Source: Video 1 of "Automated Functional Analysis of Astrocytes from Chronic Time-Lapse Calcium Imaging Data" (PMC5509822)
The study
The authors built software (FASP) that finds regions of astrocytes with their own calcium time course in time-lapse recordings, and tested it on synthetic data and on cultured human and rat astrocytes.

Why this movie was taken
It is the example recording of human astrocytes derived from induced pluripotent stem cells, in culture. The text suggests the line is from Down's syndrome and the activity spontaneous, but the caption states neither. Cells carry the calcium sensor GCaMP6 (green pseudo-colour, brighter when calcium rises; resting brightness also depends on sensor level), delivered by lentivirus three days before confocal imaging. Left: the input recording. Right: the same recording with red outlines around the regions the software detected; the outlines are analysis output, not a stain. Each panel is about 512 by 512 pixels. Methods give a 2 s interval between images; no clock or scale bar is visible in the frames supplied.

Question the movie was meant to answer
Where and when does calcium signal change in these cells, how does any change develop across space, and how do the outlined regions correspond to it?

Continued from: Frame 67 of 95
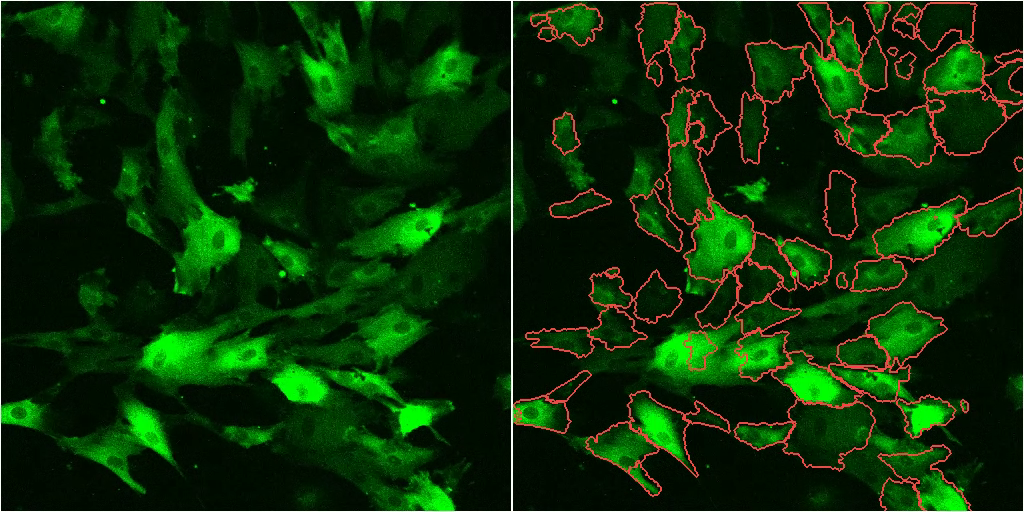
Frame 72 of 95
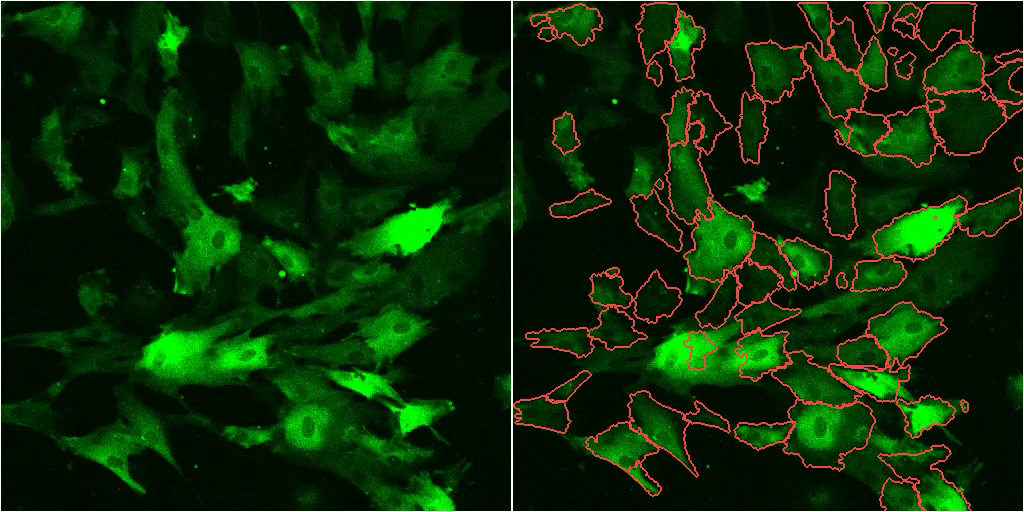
The astrocytes below the bright pair are handing over activity in a familiar order. The cell just right of the pair clears over about 6 s, nearly evenly along its length. The broad cell touching it below then ignites at its upper left, beside that cell, and 2 s later calcium surrounds the nucleus while the outer margins stay dim. The same start site and the same declining neighbour appeared about 74 s ago, which supports a persistent sensitive site and a possible link across the contact. The broad cell has not visibly answered each of that neighbour's spikes, so its own refractory period may gate the response. The tapered cell also re-brightens from its middle, on its regular 22–23 s beat.

The elongated right-hand cell saturates within 2 s and stays high for at least 8 s while its lower tail remains weaker, suggesting sustained release in the upper body. The lower-left spindle, far-left edge cell and upper-right cells recover, presumably by pumping. Near the top, an isolated cell fires mainly in its middle, so its outline again includes parts that have not risen.

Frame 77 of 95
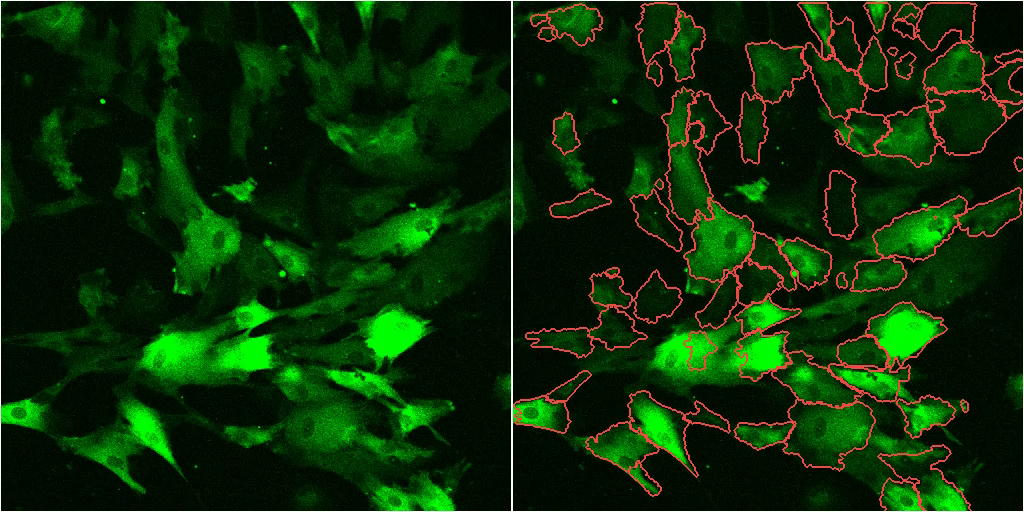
Calcium release is passing among the astrocytes right of the bright pair in a partly familiar order, with each cell reusing its own start site. The tapered cell saturates first. Within about 4 s the polygonal cell ignites at its lower edge, nearest the tapered cell, and its wave fills the body over about 7 s. All three polygonal waves so far began within about 4 s of a tapered-cell spike, at the edge nearest it, while most tapered spikes had no such response. A conditional link, answered only when the polygonal cell has recovered, is plausible; three coincidences could also be chance, and the second wave began as early as the spike itself.

As the tapered cell fades, its left-hand neighbour again begins with a spot at its pair-facing end. Almost together, the pair's right cell brightens near its right end and the small cell above fills. Their near-synchrony could reflect shared ATP or coincidence. The pair's outline fits this responsive end, while its steadily bright left cell stays largely unoutlined.

In the broad cell, calcium moves rightward past the nucleus and fades without saturating. At left, the spindle and far-left edge cell rise together again.

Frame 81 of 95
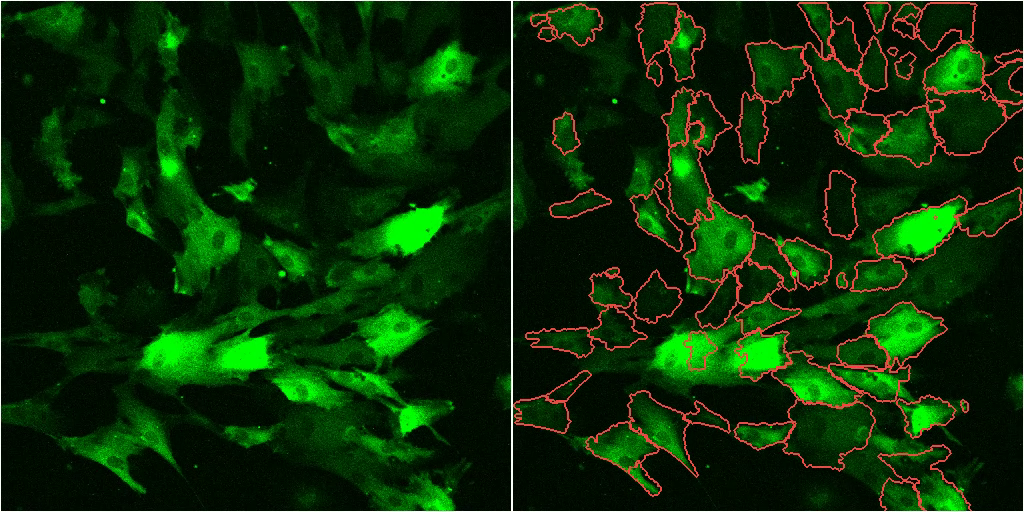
The astrocytes right of the bright pair are handing over again, with release and clearance overlapping. In the tapered cell's left-hand neighbour, the pair-facing spot takes over the left half within 2 s and reaches the right end over the next few seconds, while signal is already falling behind it. This is regenerative release followed by pumping, with its direction resolved. The tapered cell keeps fading, and the small cell at its opposite end climbs again, over 6 s or more, before the tapered cell's next spike. It fired earlier while the tapered cell was still high, so any link has a variable delay.

The elongated right-hand cell saturates again from its upper end, and the upper-right cell rises over about 6 s. The polygonal cell, lower-left spindle and far-left edge cell recover.

In the long cell above the central one, a compact site ignites mid-body, away from its earlier tip event, so this cell has at least two release sites. A narrow cell beside it and one near the top brighten almost together, from shared ATP or by coincidence. The spot fills only part of its outline so far.

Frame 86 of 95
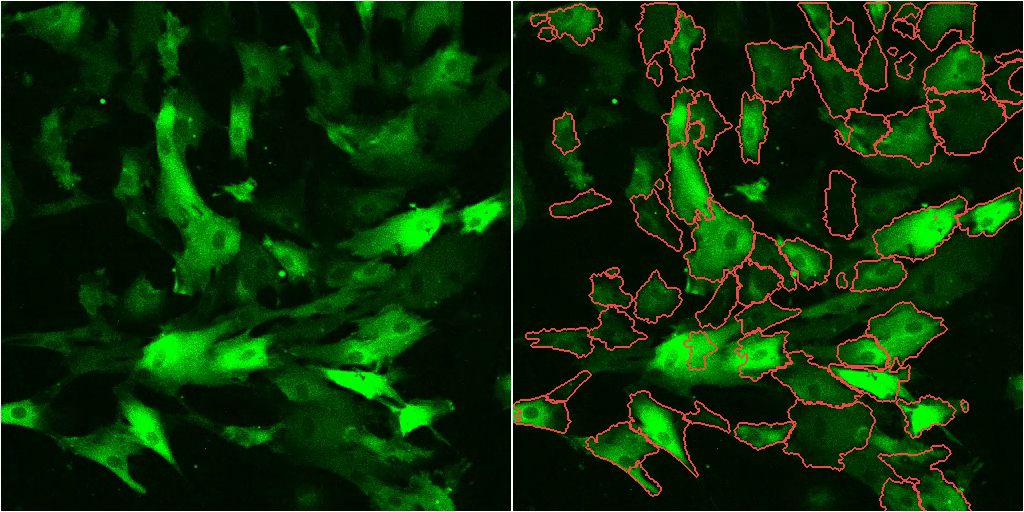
The long cell above the central one carries a directional calcium wave. From the compact mid-body site, signal expands within 2 s and travels toward the central cell over about 6–8 s, while its origin recovers. This fits ER release recruiting its neighbours, with pumping behind. The touching central cell does not saturate, so the front is not visibly relayed. The upper tip then lights up as the mid-body dims, which supports two release sites and their separate outlines.

The tapered cell saturates as its left-hand neighbour fades, again on its own 21–23 s beat, and stays high for at least 6 s. About 4 s later a small outlined cell beneath the polygonal one brightens, with its own nucleus, while the polygonal cell stays low. This small cell was quiet during the polygonal cell's last two waves, so those waves belonged to the polygonal cell's own lower edge.

The right-edge cell ignites toward its outer end as its elongated neighbour declines, filling within 2 s. The lower-left spindle rises from its upper part with the far-left edge cell only about 1 s behind. Over the recording their gap has closed from about 6 s, which points to slightly different periods more than to a fixed relay.

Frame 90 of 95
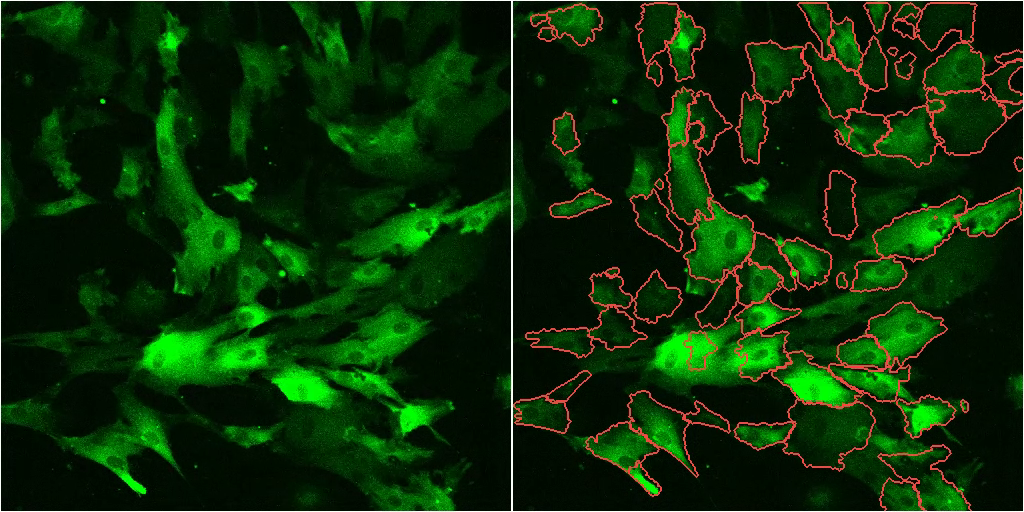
The tapered cell's left-hand neighbour fires again on the tapered cell's decline. GCaMP6 rises at its usual pair-facing end, then fills the body 2 s later and is still high after another 2 s, while the tapered cell clears. The delay, which grew from 4 s to almost 12 s over the first six cycles, has now stayed near 11 s, about half a cycle, for three. That could be two weakly coupled cells settling into alternation, or a chance pause in the drift; the far-end start still suggests a sensitive release site rather than calcium crossing the contact.

Between the central cell and the pair, a small cell rises at its left edge, surrounds its nucleus within 2 s and fills within about 4 s. As it fades, the small cell above the pair, adjoining it below, ignites most strongly to the right of its nucleus. In their two earlier pairings the lower cell fired first, and it cycles about every 27 s anyway, so a one-way transfer is unlikely.

In the long cell, the upper-tip event fades without invading the body, confirming local confinement. The triangular cell's foot saturates as the lower-left spindle declines, while its upper body stays low, so its outlined foot can act separately.

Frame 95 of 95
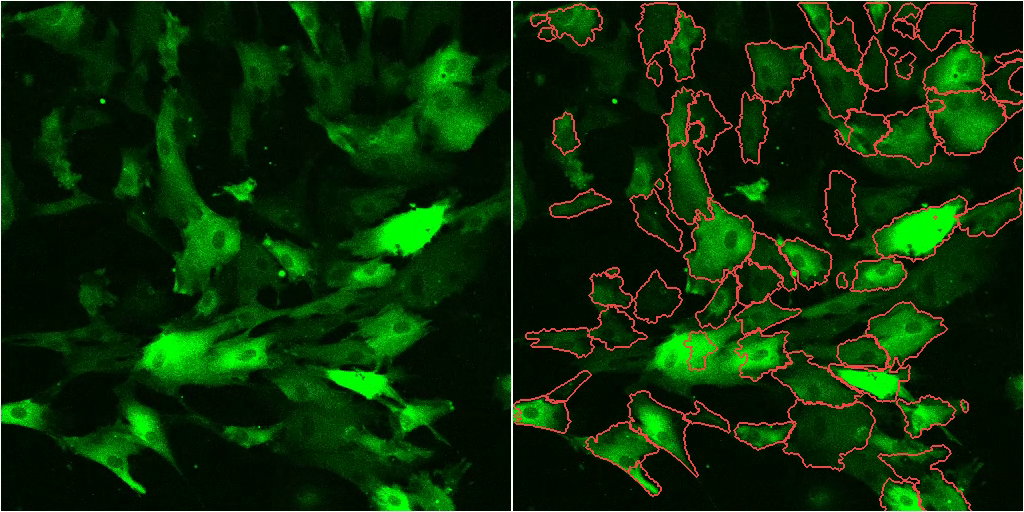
The astrocytes end the recording still cycling, each mostly from its own start site. The elongated right-hand cell strengthens again at its upper end, saturates there within about 6 s and stays high, while its lower tail stays dim and the right-edge cell recovers. The tapered cell's left-hand neighbour clears within about 4 s. The tapered cell then brightens from its middle, as in its earlier cycles, and fills 2 s later. Neither cell starts at the border they share, so contact spread between them has little support; ATP acting on sensitive sites, or separate rhythms, remain alternatives.

At upper right, one cell rises over about 4 s and the larger cell touching it below follows within a few seconds. This order has recurred, but the larger cell has answered only two of the smaller cell's six or so rises, so transfer is at best conditional. The lower-left spindle and far-left edge cell rise together again as the triangular cell's foot fades, and the edge cell, once 6 s behind, is now level or slightly ahead. A follower that overtakes its leader is not simply being triggered by it.

Overall, this favours local oscillators, perhaps weakly coupled, over one culture-wide wave. The outlines mark where activity occurs, but not its direction within a cell.

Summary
These iPSC-derived astrocytes behave as separate calcium oscillators. In each, GCaMP6 rises at a local site, spreads through part or all of the cell, then falls. This fits regenerative ER release, probably through IP3 receptors, followed by pumping, though neither was tested.

By about 12 s the central cell has carried a wave through its body. The polygonal right-hand cell fires from its lower edge, half-risen at about 14 s and again near 78 and 148 s. Other cells beat regularly throughout: the lower-left spindle every 19 s, the tapered cell every 22 s, its left-hand neighbour about every 23 s, the elongated right-hand cell every 26 s. Filling takes 2–8 s in most cells, and events last about 6–14 s at half height; the triangular cell stays high longer.

Some firing orders recur, but their delays drift. The tapered cell leads its neighbour by 4 s at first and by about 11 s later. The far-left edge cell trails the spindle by 6 s early, 1 s late, and is level or ahead at the end. Near 160–174 s the long cell shows a mid-body wave, then a separate tip event. Cells are still cycling at 188 s. Never more than about a third of the active area is up at once, so no culture-wide wave appears.

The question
The movie answers this partly. Where and when calcium changes is clear: scattered cells fire at different times (frames 7–16) and repeat (frames 28–95). Spread within cells is visible in the central, polygonal and long cells (frames 7, 11, 43, 61, 86). Transfer between cells remains unresolved: no front is seen crossing a border at 2 s sampling, and the best-repeated orders change their delay. By contrast, when 100 µM ATP was given to rat astrocytes in the same study, nearly all responding areas rose within a few frames of each other.

Many outlines match whole-cell events, as in the polygonal cell (frame 77). Others separate subcellular events, such as the long cell's tip (frame 28) and the triangular cell's foot (frame 90). They are fixed, so they conceal direction, and some include parts that lag (frames 16, 32).

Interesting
1. Similar periods can imitate coupling. The edge cell keeps pace with a cell on the far side of the field at least as tightly as with the nearby spindle, and the tapered cell and its neighbour drift apart by 7 s over six cycles. Yet that pair then holds near half a cycle for the last three, so weak coupling toward alternation is not excluded. Confidence in the drift is high, in its cause moderate. Longer, faster recordings with shuffled-timing statistics, apyrase or P2 blockers and gap-junction block would separate these; in rat cultures both gap junctions and ATP carry touch-evoked waves (PMC5640625). The best candidate links are the polygonal cell, whose three waves each began within about 4 s of a tapered-cell spike at the nearest edge, and the broad cell, which twice started beside a declining neighbour.

2. Start sites persist: the elongated cell fires from its upper end, the tapered cell from its middle, its neighbour from the pair-facing end. In other cells, small calcium signals arise at a few immobile IP3-receptor clusters (PMC8302619), which could explain this; local receptor input or cell shape are alternatives. Confidence is high for the pattern, low for the cause. Local uncaging at each end, then IP3-receptor staining of the same cell, would test it.

3. Periods differ more than threefold: the polygonal cell fires every 64–71 s, the spindle every 19 s with under 1 s of variation. Cells may differ in IP3 production or store refilling. Confidence is high for the spindle, moderate for the slow cell with only three waves. Longer recordings with an ER calcium sensor and graded SERCA or phospholipase C inhibition could test this.

